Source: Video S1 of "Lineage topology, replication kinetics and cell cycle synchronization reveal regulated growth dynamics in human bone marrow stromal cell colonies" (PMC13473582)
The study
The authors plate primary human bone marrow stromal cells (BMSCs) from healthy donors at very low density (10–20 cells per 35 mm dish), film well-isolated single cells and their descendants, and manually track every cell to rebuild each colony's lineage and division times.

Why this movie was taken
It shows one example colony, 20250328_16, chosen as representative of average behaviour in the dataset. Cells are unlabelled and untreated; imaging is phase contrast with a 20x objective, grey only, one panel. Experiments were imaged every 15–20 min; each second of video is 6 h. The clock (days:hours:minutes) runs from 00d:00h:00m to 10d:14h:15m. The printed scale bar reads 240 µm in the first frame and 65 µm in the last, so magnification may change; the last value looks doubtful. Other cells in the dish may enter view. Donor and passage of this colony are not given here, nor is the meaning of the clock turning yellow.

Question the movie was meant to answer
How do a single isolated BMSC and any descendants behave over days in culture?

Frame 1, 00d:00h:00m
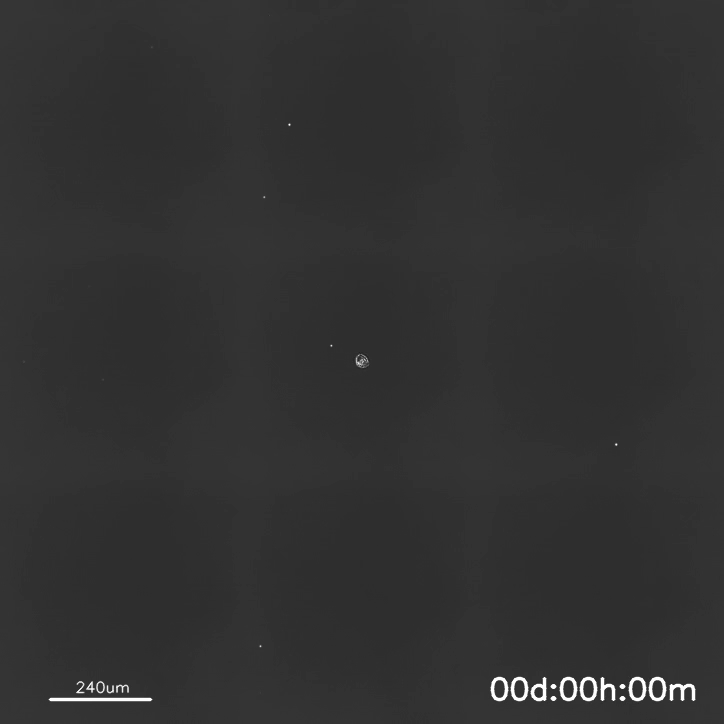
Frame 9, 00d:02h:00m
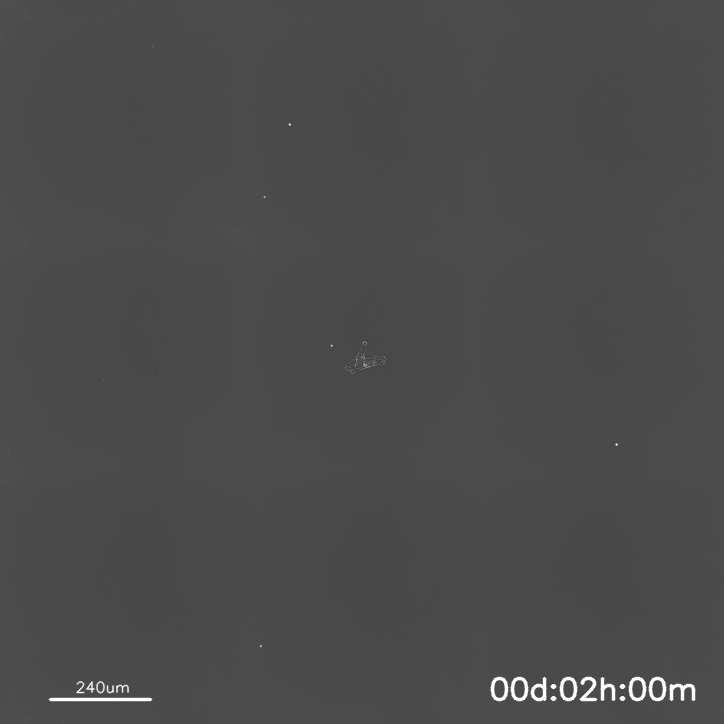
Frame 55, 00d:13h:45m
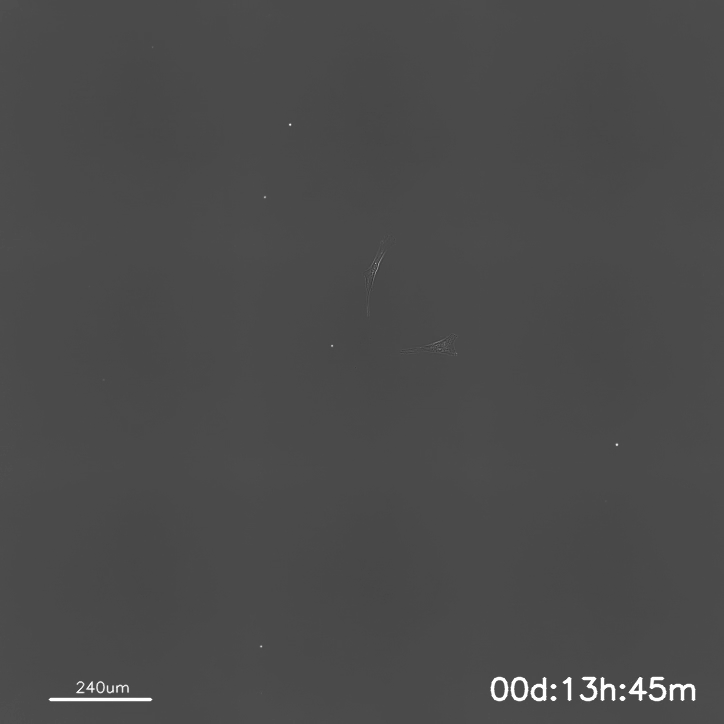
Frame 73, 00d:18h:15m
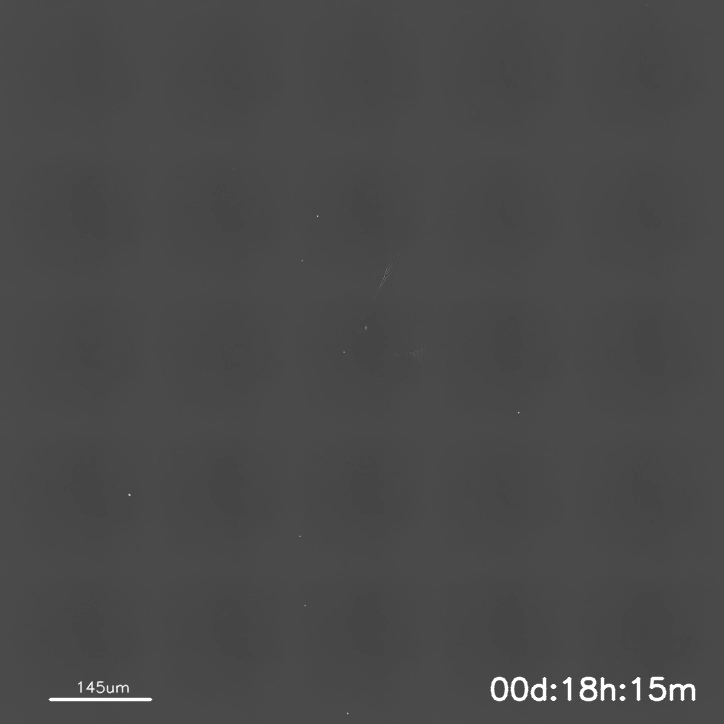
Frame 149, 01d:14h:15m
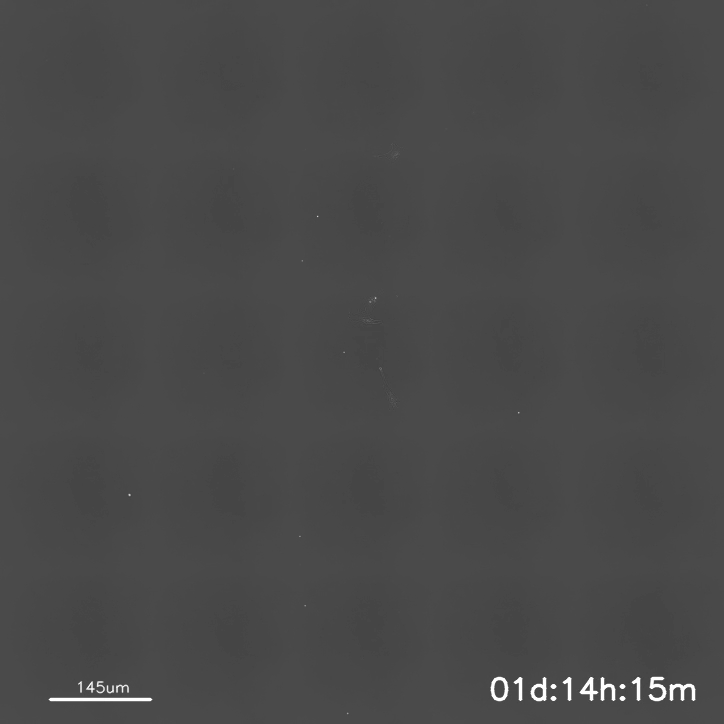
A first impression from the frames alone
Torn-off tail remnants are later picked up and carried by related cells. Seen: the spindle cell leaves anchored pieces near 15h45m and 20h30m. The first lies still until a process of its sister reaches it near 1d02h, the second until a cell touches it near 1d07h, and each then moves with the toucher. Known: migrating fibroblast-like cells shed rear material, and stromal cells leave membrane bodies on retraction fibres. Inference: kin may grip or engulf large anucleate remnants, recycling cytoplasm or passing signals inside a clone. Phase contrast cannot separate surface dragging from uptake.

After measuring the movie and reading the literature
Stem cell relatives carry off torn tail pieces
In one film of a human bone marrow stromal cell family, two of four pieces torn from crawling cells' tails lay still for hours and moved only when a relative touched them and carried them off, but the film cannot show whether they were swallowed or just stuck to the cell surface, and the other two pieces did not clearly share this fate.

First, what could not be tested: there is no membrane label, no optical section, no nuclear stain and no unrelated cell in contact, so swallowing, kin recognition and transfer of contents stay open. And the event is not a rule: of four pieces from three tail breaks that I examined, two were clearly carried.

Stromal cells crawl with a long tail that must let go of the dish. In this colony one daughter of the founder failed to retract its tail twice. At frames 61-63 a piece about 50 um long stayed behind, and at 79-81 a second. Each shortened and brightened into a compact body about 10-15 um or less across, as a sealed bag of cytoplasm would. That it lacked a nucleus is inferred from the parent dividing at frame 101.

The two bodies lay still, under 0.3 px SD over 15 and 17 sampled frames, much like debris that never moved. Nothing touched them until a process of the sister reached the first at 101, and the sister's upper daughter reached the second at 123. Each left its place by the next sampled frame (2 of 2). The first was drawn towards the sister's body before she divided. A bright body then travelled with the upper daughter, which met the second piece and bore two bodies. One could be followed for about 17 h, though identities blur from frame 145. So the reader's observation holds; one branch appears to have gathered both pieces.

The evidence against a wider claim came from a third break at 215-221. One piece stayed within a pixel until 289 with cells passing close by, and vanished as a separate spot only when cells covered it. The other shifted and was gone within about 1.5 h with no touching cell that I can see. A spot of unknown origin did not move when cells reached it. In Video S2 cells displaced two particles of unknown origin.

The mechanism is therefore only partly supported. Carrying is visible; gripping, engulfing and signalling are not. At frames 133-141 one body sat fixed at the rear while the cell advanced, which fits surface attachment. Continuity through the mitosis at 111 is inferred.

The paper does not mention or plot this. Its nearest relative in print is blebbisome release by one retraction, including from human fibroblasts; marrow stromal migrasomes are taken up by leukaemic cells. What remains new is small: two large torn tails carried by close relatives within one clone.

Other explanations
1. Generic sweeping of loose particles by a moving cell, with no special handling of remnants (20% as the whole story). For: 2 of 2 touched S2 particles moved. Against: the small one moved ~10 px and was dropped, whereas these went over 100 um; the S1 spot at (389,333) was touched or nearly touched and did not move. Origins of those particles unknown.
2. Pieces move by themselves, as blebbisomes can (3% for pieces 1-2). For: published motility; piece 4 shifted and vanished without visible contact. Against: pieces 1 and 2 moved at most 1.1 px over 15-17 frames before contact.
3. Pre-existing debris or drift (1%). Against: absent before the break; four fixed spots within 0.6 px.
4. After frame 111 the spot called piece 1 is a midbody, nucleolus or ruffle (25% after mitosis; capture at 101-109 and piece 2 unaffected). For: gap at 111, jump at 119-121. Against: spots at 109 and 113 are 3.2 px apart, and two bodies are seen once piece 2 is reached.
5. Ordinary migrasomes (5%). For: left at the rear, known uptake. Against: 0.5-3 um versus ~50 um tail segments when torn.

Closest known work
Nearest: PMC11906356 (opened), blebbisomes, up to 20 um, left on the substrate by one retraction event with a severed nanotube, also from human colon fibroblasts. Same: shedding mode and final size range. Differs: not stromal cells; blebbing not resolvable here; passages read describe blebbisomes taking up vesicles, not relatives carrying blebbisomes.
PMC9926842 (opened): human bone marrow stromal cells leave migrasomes in phase-contrast movies; leukaemic KG-1a cells take them up, CD34+ cells do not. Same: cell type, shed rear material, pick-up by a crawling cell. Differs: small vesicles, other taker.
PMC11473597 (opened): review; migrasomes (0.5-3 um) can be engulfed by surrounding cells and pass on mRNA and protein. Differs: size, no lineage.
PMC9537123 (listing only): mesenchymal stem cells phagocytose fragments of apoptotic differentiated cells. Differs: apoptotic source.
PMC7994562 (listing only): midbody remnants engulfed by non-sister cells. Differs: source is cytokinesis.
Left as new: two large torn tail pieces carried by the shedder's sister and, most likely, her daughter.

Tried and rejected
Drift or stitching jump: rejected by four fixed spots. Self-movement of pieces 1 and 2: rejected by the rest phase. A general rule that shed pieces are collected: not upheld, 2 of 4, with piece 3 at rest for about 17 h and piece 4 lost without visible contact. Debris at (348,354) as a contact control: cells came near but did not overlap, so discarded. Automatic spot detection confused pieces with ruffles and mitoses, so tracks were guided by eye with local peak refinement. Inside versus outside: not resolvable at ~4 um per pixel. Late fate: identities merge from 145, nothing to follow after ~189. A faint deposit at (397,296), left by frame 147, stays put and is not collected by 191. Literature searches on tail fragments, retraction remnants and kin uptake gave no direct match.

